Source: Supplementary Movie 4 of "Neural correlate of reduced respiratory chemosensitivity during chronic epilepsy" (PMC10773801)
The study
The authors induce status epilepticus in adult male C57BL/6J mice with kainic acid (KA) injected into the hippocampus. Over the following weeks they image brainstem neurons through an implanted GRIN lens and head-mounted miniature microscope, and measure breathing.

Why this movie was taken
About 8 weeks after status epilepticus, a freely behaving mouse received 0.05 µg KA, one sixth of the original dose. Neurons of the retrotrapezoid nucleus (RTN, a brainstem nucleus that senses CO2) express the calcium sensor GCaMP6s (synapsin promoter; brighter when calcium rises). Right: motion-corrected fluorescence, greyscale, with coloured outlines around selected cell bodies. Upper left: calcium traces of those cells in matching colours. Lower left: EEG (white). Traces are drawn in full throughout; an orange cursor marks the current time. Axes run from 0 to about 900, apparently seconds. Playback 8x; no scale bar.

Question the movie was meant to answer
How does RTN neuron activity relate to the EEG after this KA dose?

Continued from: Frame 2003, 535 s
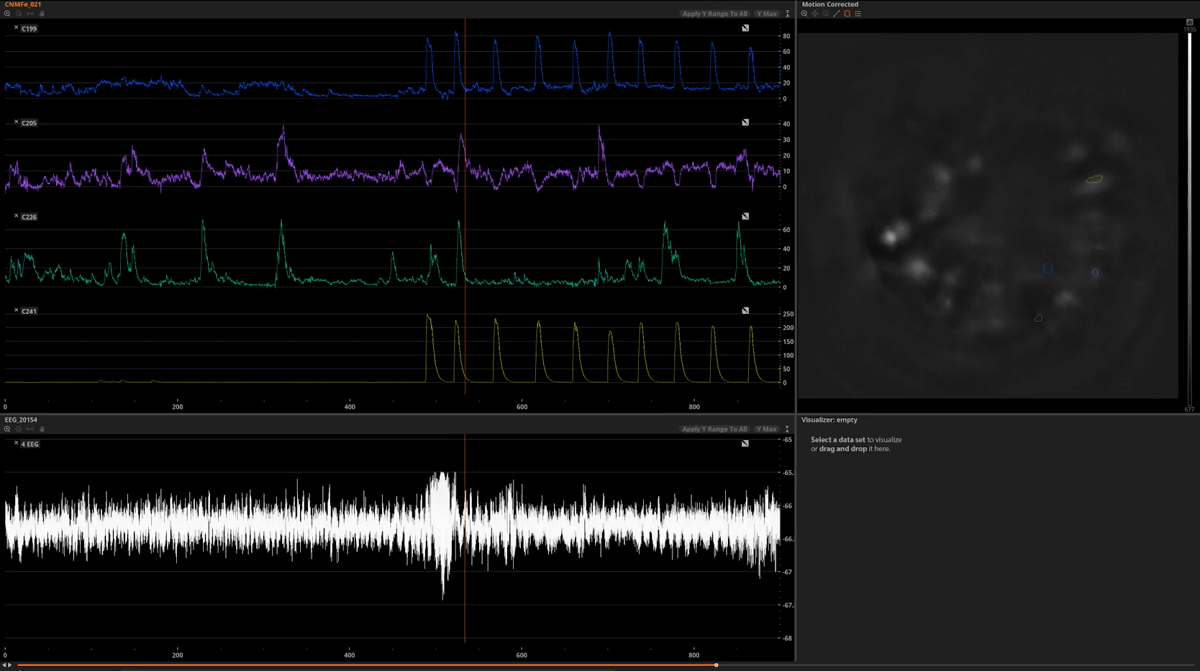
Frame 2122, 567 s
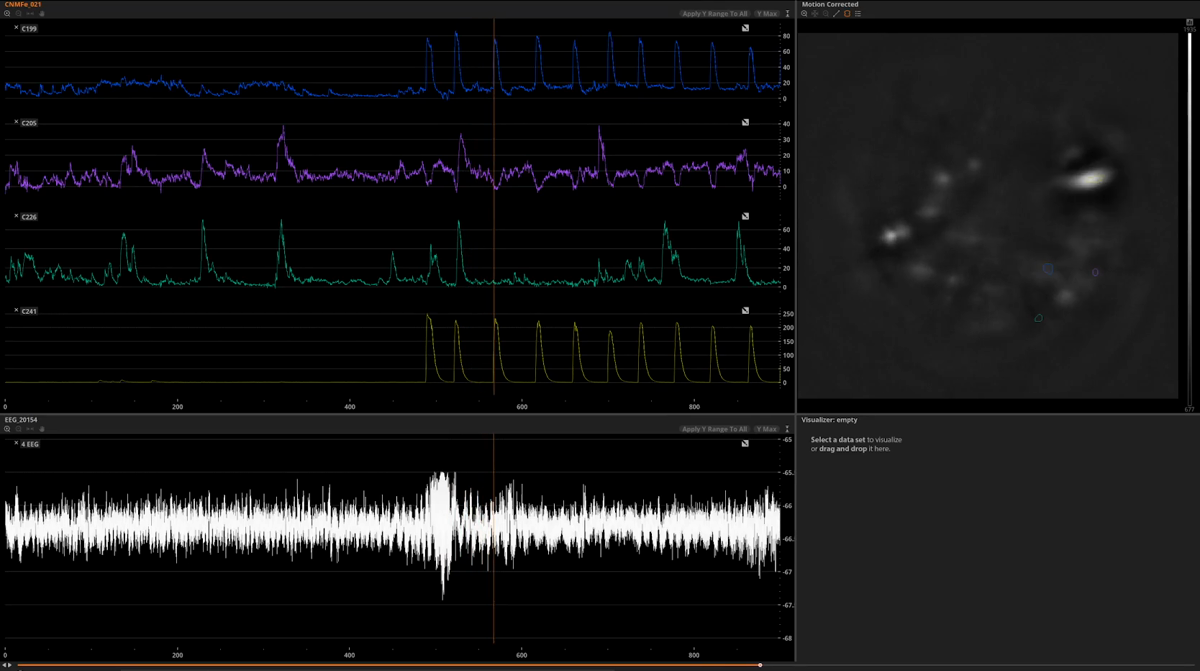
C241 fires a third time with no EEG burst under way, so its repeated discharge outlasts the event that accompanied its onset. Its soma stays dark through about 566 s and is brilliant by 567 s, while EEG amplitude is moderate. About 45 s separate this ignition from the last, against 32 s before. Silence followed by a full-sized burst again fits recovery from calcium-activated potassium current or inhibition, although recurring synaptic input remains possible.

The surge after the EEG burst dies away by about 550 s. Near 545 s the patches between C241 and C205 and below C205, which earlier fired with C226, brighten again without it, and the soma between C199 and C241 flashes a few seconds later. C226 therefore belongs only loosely to that group. It also stays flat when C241 ignites, so a C241 burst does not reliably recruit the C205–C226 pair.

C199's soma and its surrounding spots brighten in step with C241, as in both earlier discharges. C205's outline dims a little at the same time. That might mean inhibition, but C205 borders the brightened spots, so background filtering or signal separation could produce it.

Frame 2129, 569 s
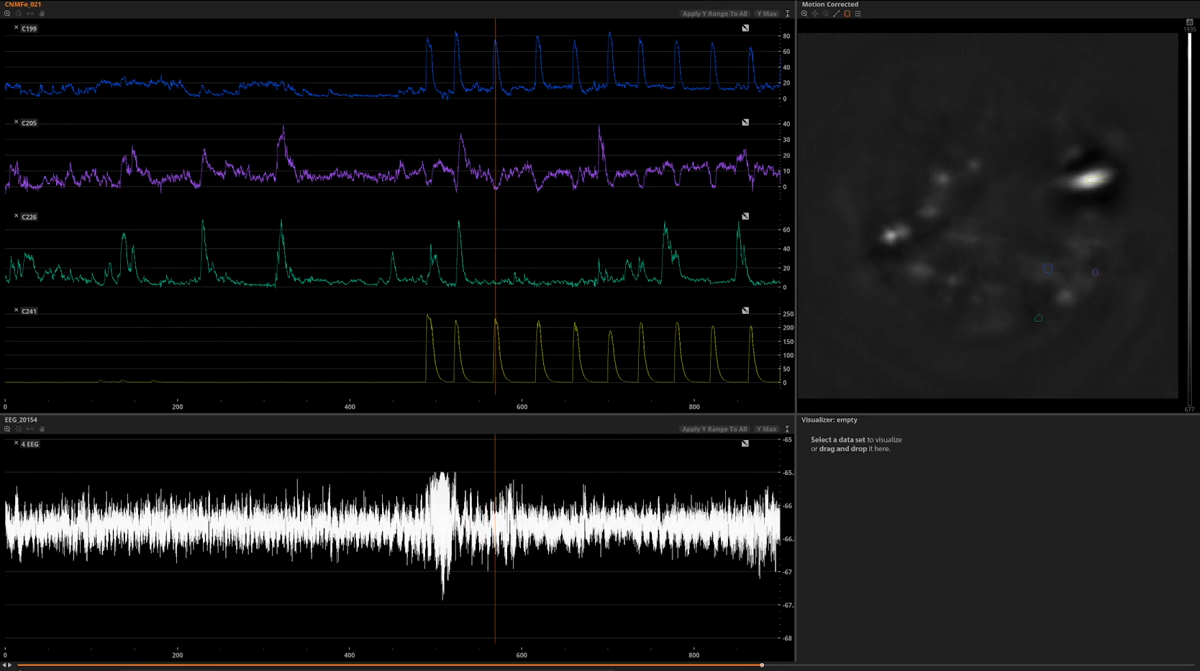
C241 is still in its third discharge and close to its calcium peak: between 567 and 569 s its soma brightens a little more and its trace nears about 230 units. Calcium that keeps rising after ignition suggests that spiking continues for at least a couple of seconds, although GCaMP6s's slow rise would also delay the peak. Mice breathe several times per second, so these discharges, tens of seconds apart, cannot be individual breath-locked bursts. A slow state change or intrinsic cycle is more likely.

C199's soma and the spots around it hold their weaker brightness alongside C241, while the left-hand cluster and C226 stay quiet and the EEG remains moderate. C205 is in its dip, as it was during the first two discharges, and its outline is slightly dimmer than before ignition. The dimming is real in the image, but C226's surroundings darken slightly too, and both cells border the brightened spots around C199. Local background filtering is therefore as likely a cause as inhibition.

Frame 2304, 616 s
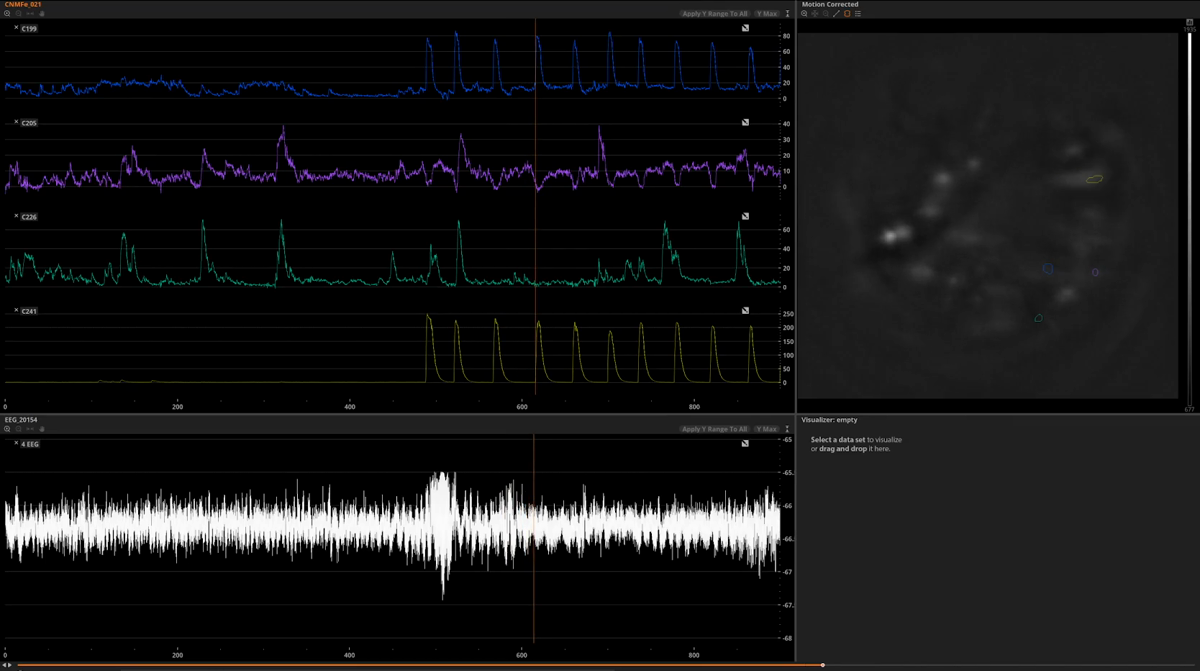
C241 completes its third discharge, rests, and begins a fourth about 50 s after the third ignition. Its soma has dimmed strongly by 577 s and stays dark from 584 to 608 s, consistent with spiking stopping and calcium being cleared. The EEG's small swell between about 580 and 590 s passes while C241 is silent, so that event neither triggers a discharge nor prevents the next. If the cell is refractory after each burst, it may have been unable to respond then.

At 616 s a glow brightens along C241's inner flank while the soma is still almost dark, and the trace's steep rise lies just ahead. The far end of this glow has already reached about half its peak brightness, so calcium rises there before the soma. It may be a process of C241, a neighbour or input neuropil that activates first. The spots around C199 begin to brighten in the same frame, which suits an input shared by both places.

C199 and C226 stay quiet through the EEG swell, and the left-hand cluster is steady. C205 recovers, then sinks toward another dip as the glow appears.

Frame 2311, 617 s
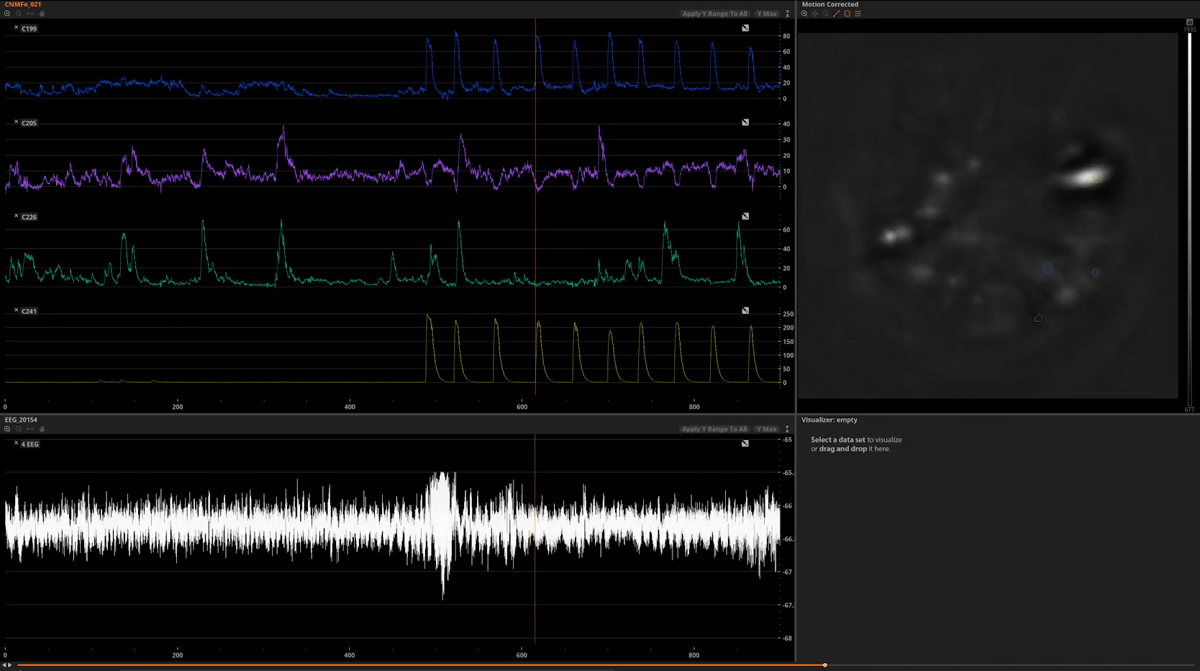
C241 ignites a fourth time, going from a faint glow at 616 s to the brightest signal in the field at 617 s, again with moderate EEG. The glow along its flank runs straight into the new bright patch, tapering along the same axis, and at 617 s the flank is nearly at its peak while the soma is still rising. This makes it more likely that at 616 s I saw the first calcium rise in C241's proximal process than a separate neighbour, although input neuropil remains possible and a small tissue shift at this moment exaggerates the offset. A soft onset followed by a jump within a second or two fits regenerative firing once a threshold is crossed.

This interval is about 50 s, after 32 and 45 s, so the cycle has slowed with each discharge so far. Recovery after each burst or recurring input could set it.

C199's soma and its surrounding spots reach full brightness with C241's flank. C205 is in another dip, and C226 and the left-hand cluster show no recruitment.

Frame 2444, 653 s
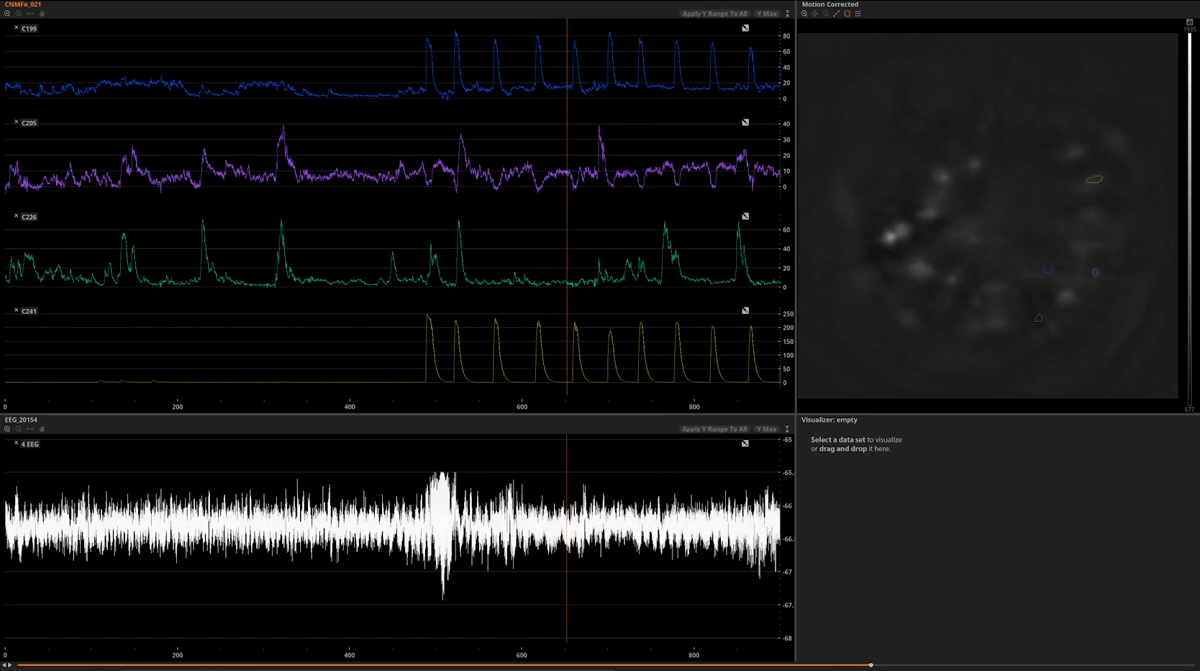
C241 ends its fourth discharge and returns to rest while the EEG stays at moderate amplitude, so stopping, like starting, needs no visible EEG event. Its soma is still bright at 623 s, leaves only a faint residue at 629 s and is dark from 635 s. That matches the earlier bursts and fits firing that shuts itself off, after which calcium is extruded and unbinds from GCaMP6s.

The last glow at 629 s lies along C241's flank and disappears with the soma's signal. This favours a process or out-of-focus part of C241 over the separate, persistently active neighbour I allowed for earlier. No glow has returned by 653 s, although the next steep rise in the trace is only about 6 s ahead, so any precursor must be brief or below detection. That rise would make this interval 42–44 s, within the range of the others.

C205 recovers from its dip as C241 falls silent, consistent with released inhibition or a fading filtering artefact. C226 stays flat, and C199 falls with C241.

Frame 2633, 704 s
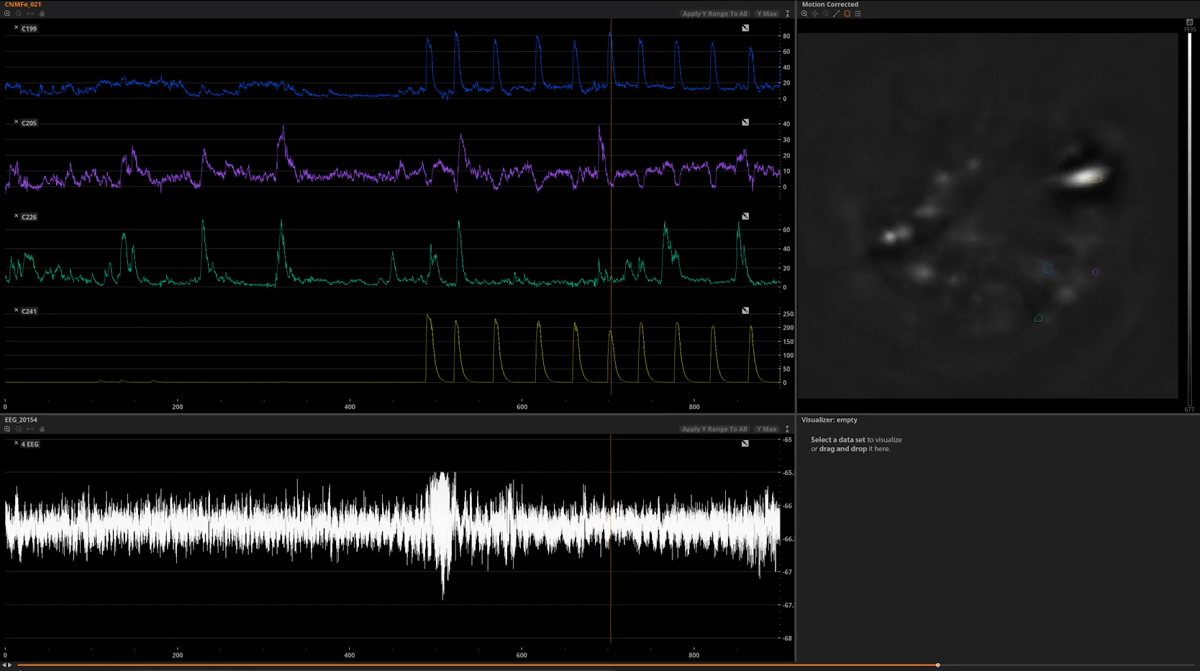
C241 completes a fifth discharge and starts a sixth about 42 s later, so its slow cycle continues while EEG amplitude stays moderate. Its soma is brilliant at 661 s, leaves a faint residue at 670 s, stays dark from 678 to 695 s and is brilliant again at 704 s. The fifth begins like the fourth: the far flank is near full brightness at 659 s while the soma has barely started. The sixth has the smallest trace peak so far, but the cell itself is about as bright as before. The tissue has shifted, moving part of the glow off the outlined soma, so there is no sign of fewer spikes or less calcium entry.

C199 reaches one of its largest peaks at the same time, its soma and surrounding spots brightening as in earlier discharges. Because C241's dip is a displacement effect, the two traces cannot be used here to exclude leakage, but C199's separate spots and faster decay still suggest activity of its own or a shared input.

C205 rises sharply near 688 s, with a smaller C226 transient and a flash in the lower soma of the left-hand cluster, while C241 is silent. That weakens my suggestion at 535 s that C241's network recruits this pair. C205 then drops to a trough as C241 ignites.

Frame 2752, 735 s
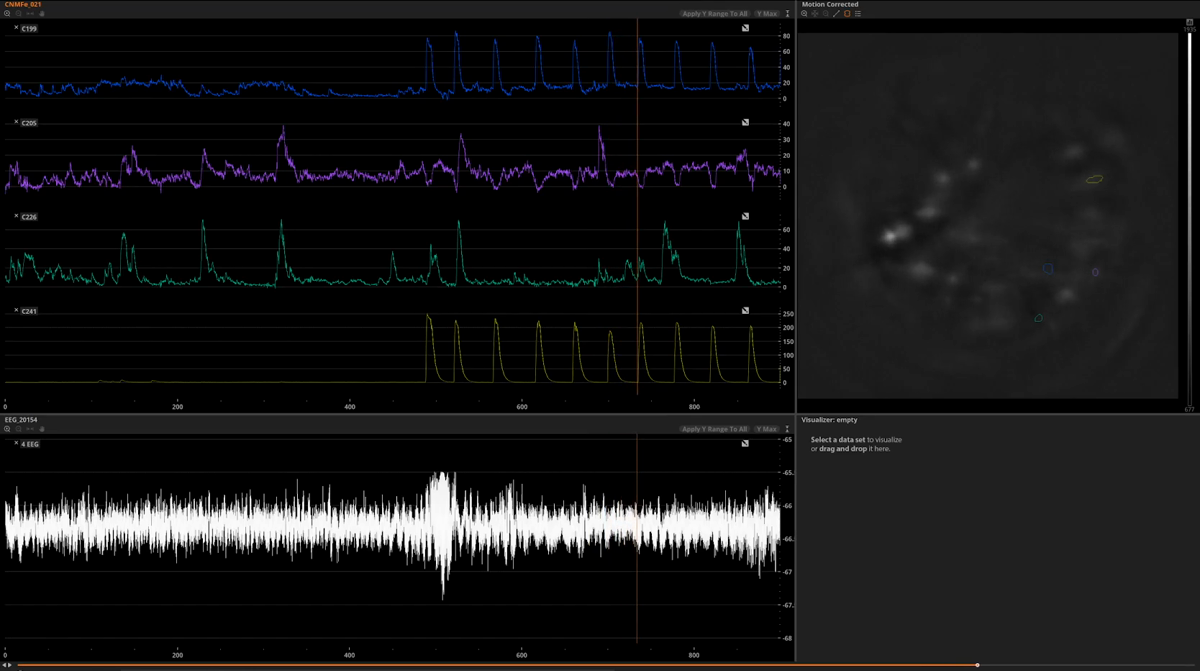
C241 ends its sixth discharge and rests, then approaches a seventh while the EEG stays moderate. Its soma has dimmed strongly by 709 s, leaves a faint residue at 714 s and is dark at 720–730 s. The tissue shift that moved C241's glow off its outline eases during the decay. A barely visible glow beside the outline at 735 s may be another soft onset, as at 616 s, because the steep rise lies only about a second ahead.

That rise puts these ignitions about 35 s apart, the shortest gap since the first. The sixth burst was not weaker in the image, so its smaller trace peak cannot explain the short gap. Burst size alone does not appear to set the cycle, which leaves variable recovery or variable synaptic input.

C199 falls with C241, again slightly sooner. C226 makes a modest transient near 722 s during C241's silence, its soma brightening without C205, which suggests some independent drive. C205 recovers to its usual level between discharges.

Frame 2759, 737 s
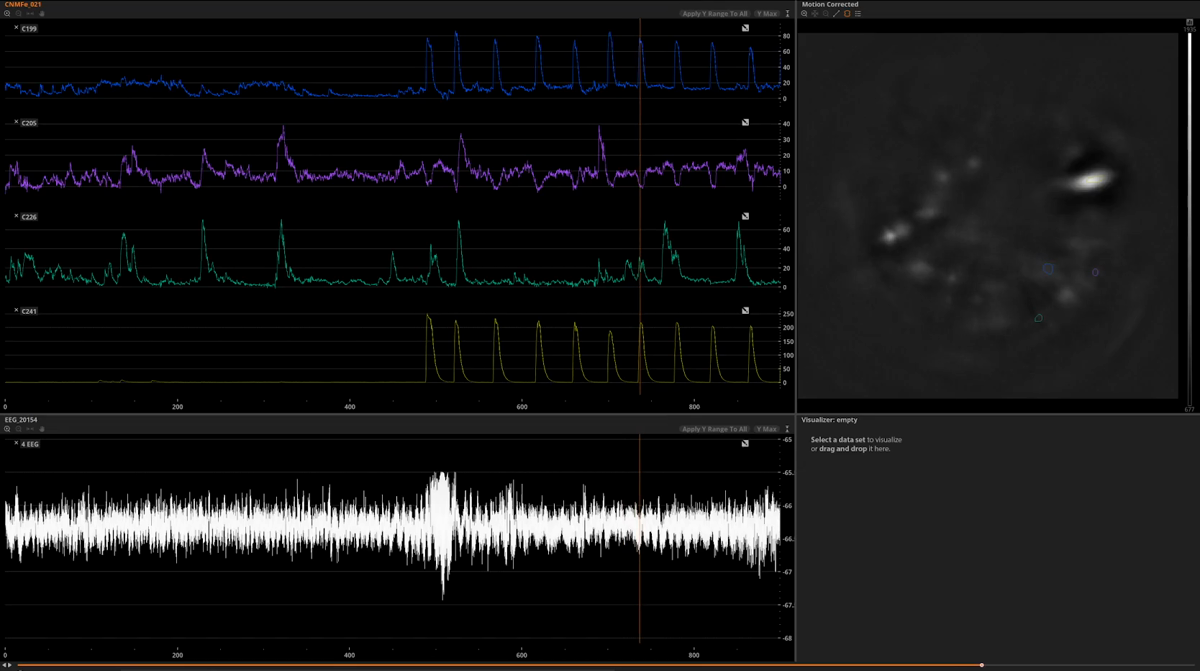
C241 ignites a seventh time, about 35 s after its last discharge, again with moderate EEG. The faint glow at 735 s was therefore probably a soft onset. At 736 s the far flank is already at full brightness while the soma has reached only half, and by 737 s the brightest point has shifted onto the soma. The flank is also far dimmer when the soma passes through the same brightness on the way down, so background filtering alone does not explain the lead. Calcium may rise first in a proximal process because its high surface-to-volume ratio lets modest entry raise concentration quickly, or because synaptic input depolarises it first. An overlapping neighbour or input neuropil remains possible, and calcium order need not show where spikes begin. The trace returns to about 220 units as the tissue shift eases.

C199 and its surrounding spots brighten with C241 and, like the flank, run ahead of the soma, which fits an input reaching both places. C205 is in another dip. C241's visible dark surround ends well short of it, but C205 borders the brightened spots around C199, so inhibition, local filtering or imperfect signal separation all remain possible. The left-hand cluster stays unrecruited.

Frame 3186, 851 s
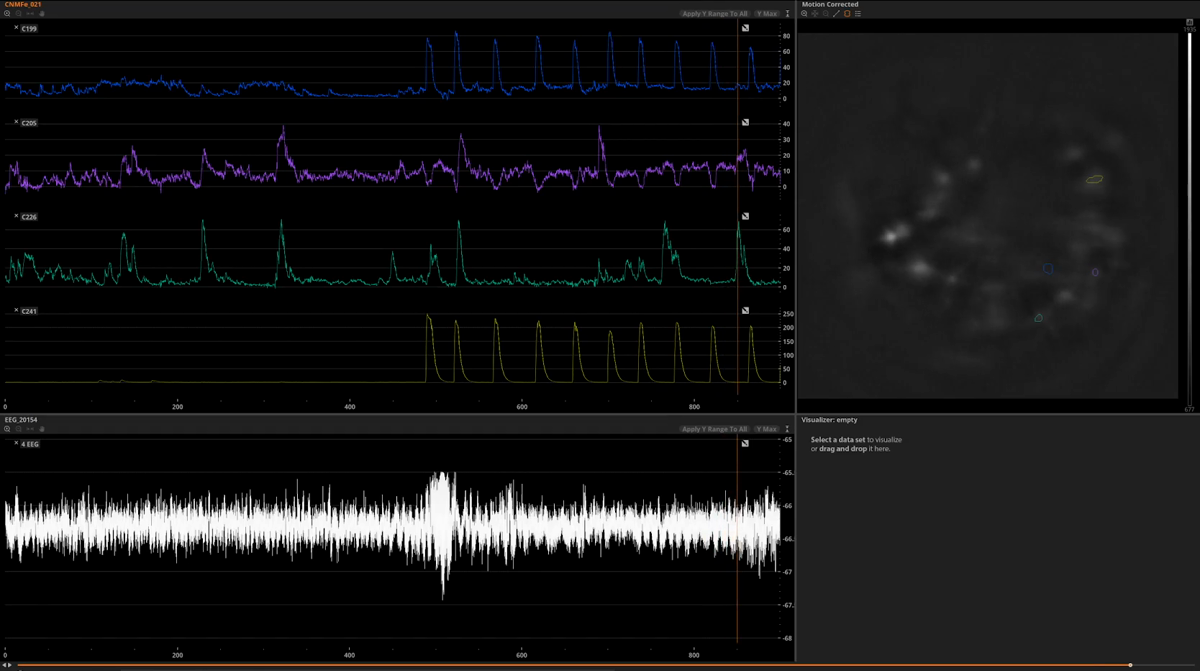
C241 goes on cycling, with an eighth discharge from about 777 s and a ninth from 819 s, some 42 s apart. Both start flank-first: the far flank is at full brightness when the soma has reached little more than a third. C199 and its surrounding spots brighten with each, slightly ahead of the soma, while C205 dips. Peaks stay near 210 units and EEG amplitude stays moderate, so the slow cycle looks steadier after the variable early intervals.

At 851 s C241 is silent and C226 is near one of its largest peaks, with C205 rising modestly. The patches beside C241, between C241 and C205 and below C205 brighten with them, the same group that fired together at about 138, 230, 320 and 450 s. This intermittent shared input therefore survives the seizure and runs independently of C241's cycle. C226 also fired strongly near 765 s, without C205 or the patches, so it is only a part-time member.

Several late C226 transients precede C241 by roughly 15 s, but none appears before the ninth discharge, so C226 is not a required trigger. The EEG is only beginning a modest late swell.

